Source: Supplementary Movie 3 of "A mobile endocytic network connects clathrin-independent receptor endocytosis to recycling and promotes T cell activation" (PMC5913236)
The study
The authors label proteins in a small area of the plasma membrane of living Jurkat T cells (a human T cell line) by photoactivation, then follow where they go, in order to study the internalization and recycling of the T cell receptor and associated signalling proteins.

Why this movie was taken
It follows the kinase Lck in an activated cell; companion movies follow the receptor subunit TCRζ. The cell expresses Lck fused to photoactivatable mCherry and sits on glass coated with anti-CD3 and anti-CD28 antibodies, which activate it. Brief 405 nm light on a restricted membrane region switches on the fluorophore there, so white signal reports photoactivated Lck; unactivated Lck is dark. Single panel, live confocal at 37 °C, imaged for 250 s after photoactivation; 33 frames, so probably about 8 s apart (not printed). No clock or scale bar is visible in the frames supplied.

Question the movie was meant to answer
Where does Lck labelled at one area of the membrane go over time in an activated T cell, and is any of it seen in vesicles?

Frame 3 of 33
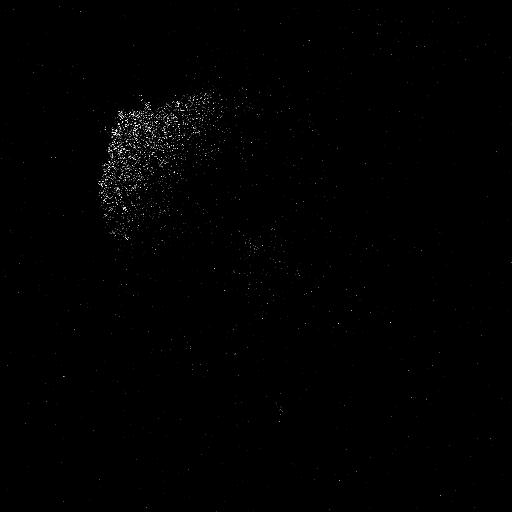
Lck is the Src-family kinase that starts T cell receptor signalling by phosphorylating ITAM motifs on TCRζ and the CD3 chains. Myristate and palmitate anchor it to the inner leaflet of the plasma membrane, where it diffuses laterally. Other work also places a pool on Rab11-positive recycling endosomes, from which it is delivered to the synapse (PMC8265274). Here anti-CD3 and anti-CD28 on the glass engage the receptor and CD28, so the Jurkat cell has probably spread into a flat, synapse-like contact. The cell is almost dark in the first two frames; the pulse then switches on Lck in one membrane region, marking a cohort whose later position can reveal diffusion, endocytosis, or both.

This is the first frame after activation, so probably within about 8 s of the pulse, and roughly 70% of the cell's signal lies in one peripheral sector covering about a tenth of its area. Its signal ends abruptly at the outer side, probably the cell margin, with a small projection that may be a membrane protrusion, but thins gradually inward, as expected if membrane-bound molecules are already diffusing out, although stray activating light could also blur that border. A faint, sparse patch near the cell centre was already there before the pulse and roughly doubles with it. Part of it is therefore cell background or Lck already fluorescent, and the rest perhaps an internal Lck pool hit by stray light. The signal is too grainy to identify any vesicle yet.

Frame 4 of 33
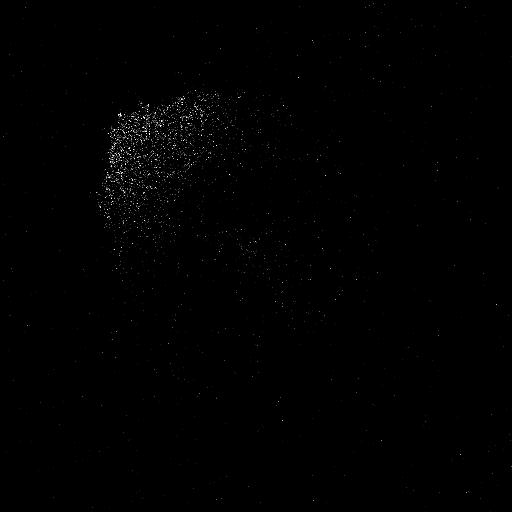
Labelled Lck is spreading out of the activated zone, most simply by lateral diffusion along the inner leaflet. In about 8 s the sector has lost roughly a quarter of its signal while the membrane bordering it, along the cell margin in both directions and further inward, has gained, so molecules are probably redistributing rather than new ones being switched on. The outer boundary stays sharp, as expected if the cell edge confines them. A border set only by stray activating light would not advance after the pulse, so diffusion now looks the better explanation for the inward gradient. In activated Jurkat cells Lck diffuses at about 0.7 µm²/s (PMC4782156), enough to move a few micrometres in this time, whereas endocytic transport would usually carry cargo as discrete spots.

The faint central patch persists in about the same place, so it is a real structure rather than noise. Because it was visible before the pulse, its signal cannot be read simply as Lck labelled at the sector. It neither brightened in this interval nor resolved into a vesicle.

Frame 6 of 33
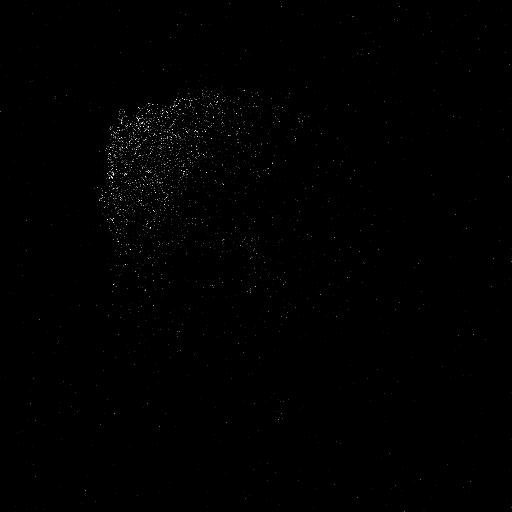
Labelled Lck keeps spreading through the membrane without leaving the activated zone abruptly. Over about 16 s the cohort thins where it began and reaches farther along both arms of the cell margin, while scattered signal appears farther inward. This gradual flattening of a gradient is what lateral diffusion predicts; photobleaching may add to the dimming, but cannot explain the gain outside the zone. The sector remains the densest region, so mixing is far from complete. Some Lck may be slowed there by binding partners or membrane domains, though incomplete diffusion alone would suffice.

The central patch persists without brightening. Sparse signal now lies between it and the sector, but the label still falls to a low there and rises again at the patch, so the patch is not simply the leading edge of diffusing Lck. No bright spot persists or moves as a vesicle would, so endocytosis is not evident yet.

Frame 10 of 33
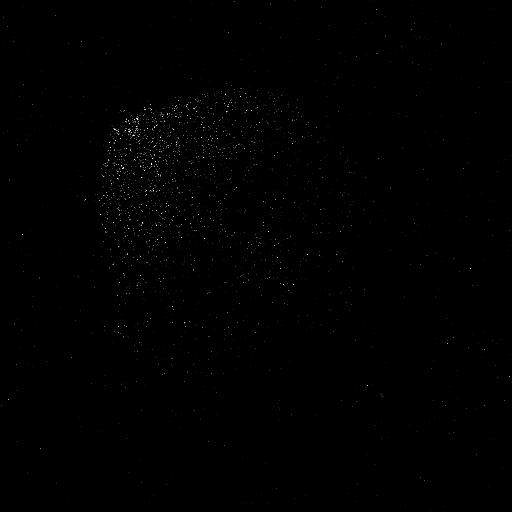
Lck continues to equilibrate across the membrane. Over about 32 s the original sector has thinned, while labelled molecules have moved inward and along both arms of the margin, with only a faint scatter toward the far side. The change is gradual, without a sudden loss or a moving clump, as expected for lipid-anchored Lck diffusing down its gradient. The sector is still densest, so mixing remains incomplete. A small dense area at its outer corner could be folded membrane or slowed Lck, but the grain cannot distinguish them.

The central patch still stands out beyond a zone with fewer labelled molecules, whereas simple diffusion over a uniform sheet should decline steadily. An internal pool, perhaps recycling endosomes with some Lck already fluorescent, is plausible, although uneven membrane in the focal plane could also produce the dip. The patch has brightened slightly, but so has the membrane around it, and no individual vesicle can be followed, so delivery by endocytosis is not shown.

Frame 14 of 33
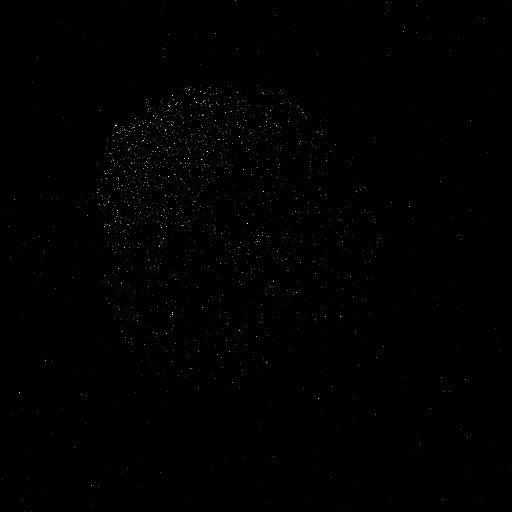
Labelled Lck has now reached much of the far side of the cell. Over about 32 s the original sector has thinned modestly, while sparse signal fills in beyond the centre and begins to trace the opposite margin. With the diffusion rate quoted earlier and a spread Jurkat cell typically 10 to 15 µm wide, crossing in roughly 100 s is plausible for inner-leaflet diffusion alone. Redistribution looks slower than at first, as expected when the gradient driving net flux flattens, yet the sector remains densest.

The dense outer corner did not last, so it was probably grain rather than folded membrane or slowed Lck. The deeper patch stays near the cell centre, still separated from the sector by a poorly labelled zone. That position would suit endosomes near the centrosome, but no organelle marker confirms this, and membrane out of focus could also make the gap. The patch shows no clear gain beyond flicker, and no spot can be followed as a vesicle.

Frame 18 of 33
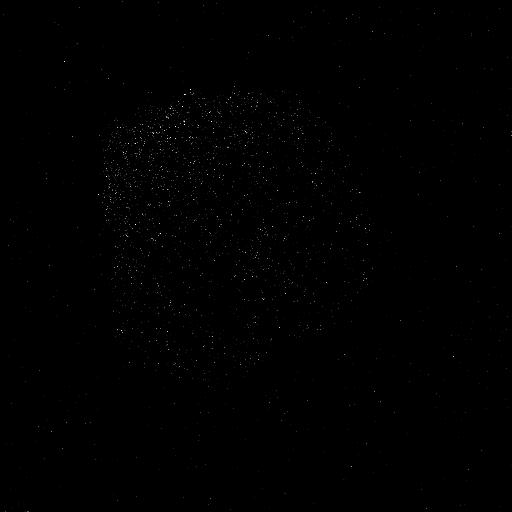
Lck is still evening out over the membrane, but more slowly than free diffusion predicts. Over about 32 s the activated sector has thinned, while labelled molecules now cover nearly the whole cell face out to the far margin, with no enrichment at the edge. Yet at roughly 120 s the sector is still about twice as dense as the cell average. Its excess has halved about every 55 s since the pulse; in a flat sheet 12 to 15 µm across, Lck moving at 0.7 µm²/s should halve it in some 10 to 16 s. Without a scale bar this is tentative, and membrane folds would lengthen the real path, but Lck may also be held back, perhaps by SH2-mediated binding to signalling partners or by clustering; locking Lck in its open form roughly halves its mobility in other work (PMC4782156).

The central patch fluctuates without lasting gain and stays put, which fits a resident endosomal pool but does not show Lck arriving there. The grain still hides any individual vesicle, so endocytosis remains unproven.

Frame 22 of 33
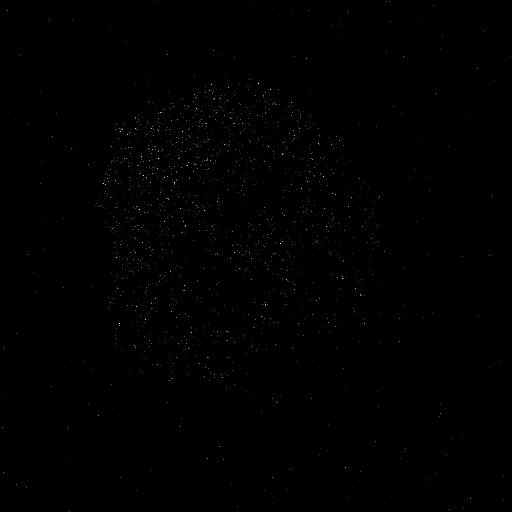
Lck keeps evening out slowly: over about 32 s the activated sector thins by nearly a fifth, its density now grading into the neighbouring membrane with no clear border, while the far part of the cell gains a similar fraction. This is net movement rather than bleaching alone, because the whole-cell signal falls by only a few percent. The sector still carries the most label at roughly 155 s, so mixing remains incomplete. Slowed Lck is one reason; folds and the cell's upper surface, which lengthen the diffusion path and add membrane to the sector, are another.

A poorly labelled zone beside the central patch stays at about half the average density although Lck has already reached the margin beyond it. A continuous contact membrane should have filled in, so there the focal plane probably passes through cytoplasm, the underside of the nucleus, or membrane lifted from the glass. This favours an internal location for the patch, perhaps endosomal, but the patch grows too little to distinguish from flicker and does not resolve into vesicles.

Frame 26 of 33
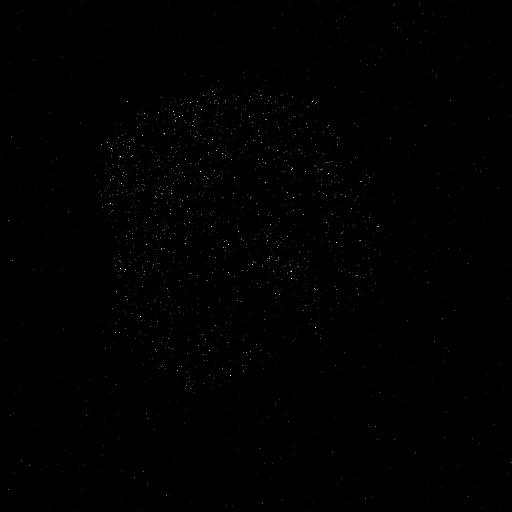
Lck is still flowing out of the activated sector, though the gradient that drives it is now shallow. Over this interval the sector loses roughly another fifth and the far part of the cell gains a little over a tenth, yet at roughly 190 s the sector remains about twice as dense as the far side. As the difference shrinks, exchange in opposite directions comes closer to cancelling, so net flow slows even though single molecules should move as fast as before. The lingering excess could reflect slowed Lck, extra folded membrane, or diffusion not yet finished, and the movie cannot separate them.

The central patch persists without a clear gain, which still fits a resident pool, probably endosomal. The poorly labelled zone beside it has ragged, flickering edges and is crossed by scattered signal, but it stays at about half the cell's average density. Small bright clusters appear without persisting or following a path, so no labelled vesicle can be identified.

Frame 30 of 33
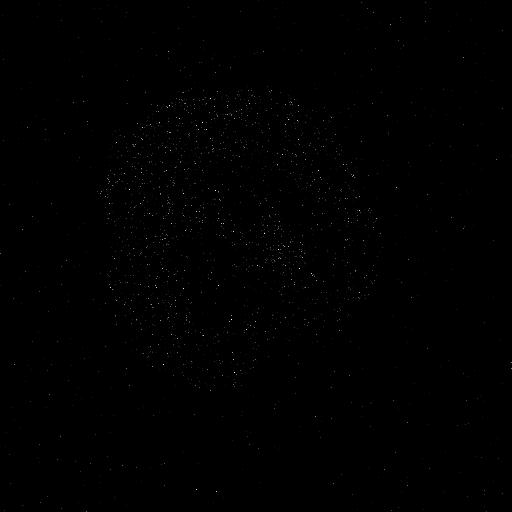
Lck continues to even out slowly at roughly 220 s: the activated sector has thinned by about another 15% and is now some 1.7 times as dense as the far side, down from about twofold. Label covers the whole cell face rather than its edge alone, as expected when lateral exchange approaches balance in a spread membrane.

The central patch now brightens modestly while the cell as a whole dims slightly, reaching about one and a half times the average density, beside a zone that stays at less than half of it. Nearly equilibrated Lck should not leave such a hole in a continuous contact membrane, so an optical section that there passes through cytoplasm or the underside of the nucleus, with an internal Lck pool beside it, is the better guess. A pericentrosomal recycling compartment would fit, though folded membrane remains possible. The patch's gain could mean Lck arriving there or the compartment settling further into the focal plane. No vesicle can be tracked into it, so endocytic delivery is not shown.

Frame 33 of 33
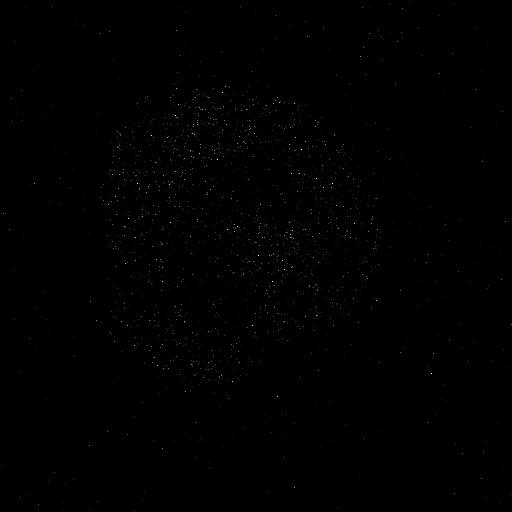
Lck ends the movie close to an even spread, at roughly 250 s, after a last small shift: the far part of the cell gains a little more and the activated sector keeps only about a third more label than it. The cohort that began in one peripheral sector now covers the whole cell face, so lateral diffusion in the inner leaflet explains most of its fate.

The central patch brightens further and is now the densest part of the cell, nearly twice the average, while the whole-cell signal holds steady. It looks broader, and its densest part lies slightly farther from the activated side than it did at first. The poorly labelled zone beside it stays open. The patch gains more than the membrane around it, so labelled Lck may be collecting there, and a loose endosomal pool near the centrosome is my guess. That could come from endocytosis, from Lck extracted from the membrane by UNC119, which other work describes (PMC8265274), or only from a small change of focus or membrane folding. No labelled vesicle can be followed into it, although this sparse signal could hide small or weakly labelled ones.

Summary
Lck, the kinase that phosphorylates TCR ITAMs, is held on the inner leaflet by myristate and palmitate, so it can move sideways through the membrane without trafficking. In this cell, on activating glass and almost dark before the pulse, the labelled cohort first occupied one peripheral sector with a sharp outer edge and a fading inner one (within about 8 s). By about 30 s it had thinned there and spread along both arms of the margin and inward. By about 120 s sparse label covered almost the whole cell face, though the sector was still about twice the cell average. The sector was about twice as dense as the far side at about 190 s and a third denser at 250 s, so net spreading slowed but continued to the end. Whole-cell signal fell by about 40%, so bleaching or loss from focus adds to the dimming, but neither can explain the gain on the far side. A separate patch near the cell centre was faintly visible before the pulse, roughly doubled with it, and rose slowly afterwards, mostly in the last 60 s, ending nearly twice as dense as the cell average.

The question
The movie answers the first half fairly clearly and the second only weakly. Labelled Lck spreads from its sector (frame 3) along the margin and inward (frame 6), covers most of the cell (frame 18) and ends near even (frame 33), mostly, it appears, within the plasma membrane. I could identify no vesicle: no bright spot persists or follows a path. The companion movies of TCRζ differ: several bright puncta appear per frame in both resting and activated cells, and in the activated cell the central signal grows about threefold within two minutes of the pulse. The contrast suggests that Lck is not carried in as TCRζ is, but this Lck cell is several times dimmer, and spots only as prominent as a typical TCRζ punctum in the activated cell would mostly be lost in its grain. Strongly labelled vesicles are therefore unlikely; weak ones are not excluded. Overall, a partial answer, favouring diffusion over visible vesicular uptake.

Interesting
1. The central patch predates the pulse, so part of it is cell background or Lck already fluorescent; the activated TCRζ cell also has faint central signal beforehand. Its late rise exceeds that of the membrane around it. Endocytosis, extraction of Lck by UNC119 (described in PMC8265274), or a focus change could each cause that. I have low to moderate confidence that it is an internal Lck pool. Untransfected cells, Rab11 and centrosome markers, and a z-stack would distinguish these.

2. The sector's excess halves about once a minute. For a cell 12 to 15 µm across, a flat-sheet estimate gives about 0.1 to 0.2 µm²/s, below the 0.7 µm²/s reported for Lck in activated Jurkat cells (PMC4782156). Activated Lck may be slowed by binding partners or clustering, but membrane folds would do the same. Confidence is low without a scale bar. Comparing resting cells, SH2-mutant Lck and a membrane dye would test it.

3. Label fills the face as densely inside as at its margin, except for low-signal zones beside the patch that stay at about half the average from frame 15 to the end. The focal plane may cut through cytoplasm or the nucleus's underside there, or the membrane may be lifted from the glass. Their ragged edges flicker but the zones persist, so I lean moderately toward a real structure. TIRF imaging with a nuclear stain and a membrane marker would test this.

